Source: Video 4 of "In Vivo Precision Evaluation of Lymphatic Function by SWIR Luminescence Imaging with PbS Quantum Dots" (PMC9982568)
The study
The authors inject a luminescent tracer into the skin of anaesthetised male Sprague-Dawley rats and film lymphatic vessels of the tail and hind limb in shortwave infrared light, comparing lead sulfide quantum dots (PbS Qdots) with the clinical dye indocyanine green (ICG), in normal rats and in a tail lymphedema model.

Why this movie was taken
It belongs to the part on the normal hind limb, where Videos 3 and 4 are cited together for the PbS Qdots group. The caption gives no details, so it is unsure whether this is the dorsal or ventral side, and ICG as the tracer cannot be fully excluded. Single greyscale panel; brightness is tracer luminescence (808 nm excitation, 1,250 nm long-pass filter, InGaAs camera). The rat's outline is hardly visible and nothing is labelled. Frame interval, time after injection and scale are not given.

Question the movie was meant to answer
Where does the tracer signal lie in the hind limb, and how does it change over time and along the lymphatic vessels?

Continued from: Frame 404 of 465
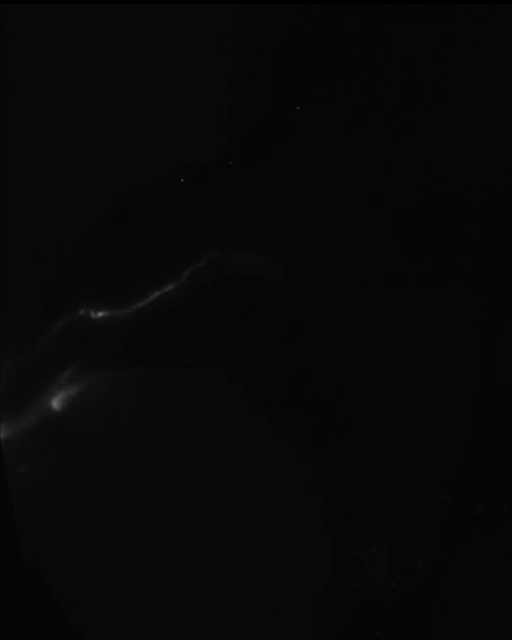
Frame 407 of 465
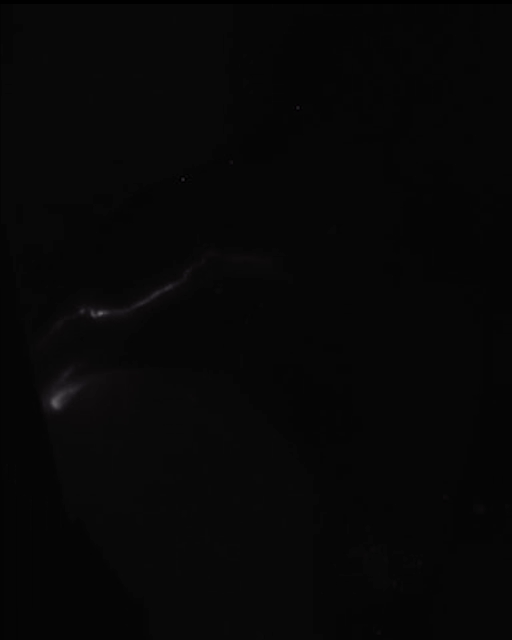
The lymphatics show no clear redistribution of labelled lymph; an opaque object sweeps in from the field edge and hides their upstream ends. Its straight, dark edge covers the bright entering stretch first, then nearly all of the supplying strand up to the comma-shaped focus, and also the start of the second collector's approach. A lymphangion contracting would clear its own lumen, not blank two separate routes and the tissue between them along one line.

The focus and its second arm stay in place and keep most of their signal right beside the object. This is the strongest evidence yet that their light comes from tracer held locally, not glow from the strand or the injected skin. The object is not visibly dragging the tissue, though gentle pressure cannot be excluded.

The second collector's kinks stay bright, and the stretch beyond looks only slightly less beaded, within compression flicker. No new packet passes, and none would be expected so soon after the last one if the earlier spacing holds.

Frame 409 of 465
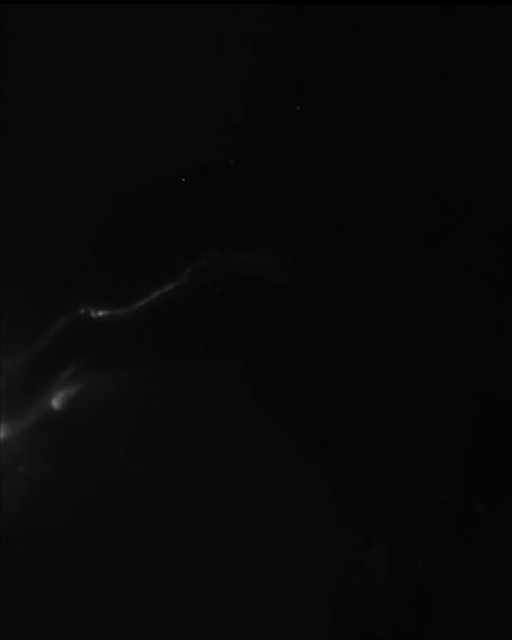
The second collector comes back into view with more labelled lymph at its upstream end. The opaque object has withdrawn, and both upstream routes reappear within two frames. The approach can be followed to the field edge, broad and faint there, yet clearly brighter than when it was last uncovered, even after allowing for the returning haze. Lymph has therefore probably entered it while it was covered, from the injected skin or an upstream lymphangion; the object may have helped by pressing out of view. The kinks and onward stretch keep their signal, and the new lymph has not yet reached them.

The bright entering stretch and the supplying strand return at their earlier places, so they kept their tracer while covered. The comma-shaped focus and its second arm have not shifted, so the object left no visible displacement of the tissue.

With the strand uncovered, its course runs along the side of the focus and lines up with the second arm. This suggests the arm is the strand's continuation and the comma a side branch or loop, although vessels overlapping at different depths could look the same. Haze and the faint spot below the strand return together, again fitting a skin feature lit by scattered light.

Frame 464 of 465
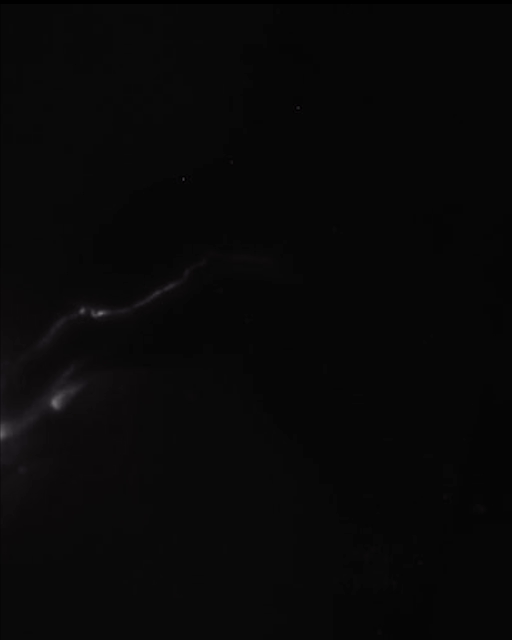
The second collector passes its seventh and largest packet of labelled lymph, and this one leaves the vessel fuller. The broad, faint signal at the field edge was its front: that edge stretch dims slightly while a streak brightens farther along the approach, then spreads up to the kinks by about frame 424. The part of the approach nearest the kinks then gives up some of its signal as the small upstream spot flares at about 430, 37 frames after the last flare. Afterwards approach and spot both stay bright, instead of falling back to their earlier level.

Entry is fast and the later spread slow, always away from the edge. The transfer from approach to spot repeats the earlier packets and fits lymphangion contraction with valves preventing return. The unusually large inflow came straight after the object's widest sweep, so massage or pressure on the injected skin may have supplied it. Seven passages 34 to 57 frames apart make rhythmic pumping likely, but with no wall resolved and the object often nearby it is not proved.

Beyond the kinks, the vessel looks more beaded, perhaps lymph held between valves, though compression could contribute. The comma-shaped focus, its second arm and supplying strand hold steady, so the visible pulse used only one route.

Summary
In a rat hind limb, collecting lymphatics carry fluid taken up from the skin, normally by lymphangion contraction, with one-way valves preventing return. The tracer, probably PbS quantum dots, marks the labelled lymph they hold. At frame 1 it filled one small focus joined to a faint strand. By frame 59 a second, kinked collector had filled, and by frame 146 the focus had become bean-shaped. Limb tissue shifted between about frames 190 and 224, most strongly at 212 to 220, changing the focus's apparent form to a hook and then a comma. A second arm was visible from about frame 224 and distinct by frame 316. From about frame 144 the second collector passed seven discrete packets away from the field edge. A small spot upstream of its kinks flared near frames 144, 197, 231, 283, 340, 393 and 430. Each time the kinks gained signal afterwards, and in most passages the approach dimmed and then refilled. An opaque object repeatedly shaded the upstream ends, so sudden losses there were not emptying. Contraction of a vessel wall was never resolved.

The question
The movie answers the question in large part. Tracer lies in two routes: a strand leading to a comma-shaped focus with a second arm, and a separate kinked collector (frames 253, 373 and 464). Over time, the focus fills early and then holds its signal, while the collector gains signal progressively farther from the field edge (frames 163, 253 and 316). Much of that gain comes in steps that follow the packets and are then kept. The packets are 34 to 57 frames apart and always run away from the field edge, which supports rhythmic pumping past valves, but outside pressure is not excluded. A long faint band beside the collector was there from the start and is a separate structure, probably a limb contour. With no scale, frame interval or injection site, speed, pulse rate per minute and anatomical direction cannot be given, and the far end gives no clear outlet or destination node.

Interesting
1. Packets repeated in the second collector while no pulse was seen in the other route. Neighbouring collectors may pump independently; in the rat tail, two parallel collectors differ in transport (PMC3744037). The packet at frame 231 passed in still tissue with no object in view, and the one near frame 283 began in the approach itself while the object hardly moved, which favours pumping. Other passages came close to movements of the object or tissue, so massage may have contributed, especially to the large last inflow. I am confident of the passages and fairly confident of pumping. Recording untouched limbs with known timing, then adding a nitric oxide donor, which lowered packet frequency in rat tail collectors (PMC3744037), would test this.

2. The kinks and a small spot just upstream kept their places from frame 253 to frame 464, and the spot flared with every packet, with beading beyond. Lymph may pause there at a valve or winding segment before passing on. I am sure of the repeated flares and unsure of valves, since compression alters fine texture. Staining the excised vessel for PROX1, which is strong in valve endothelium, would locate valves.

3. The focus held its tracer, and the second arm lined up with the supplying strand and slowly gained signal. The focus could be a side branch, a looped collector or a small node; I lean weakly toward connected vessels. Imaging from two angles, followed by dissection and histology, would separate them.

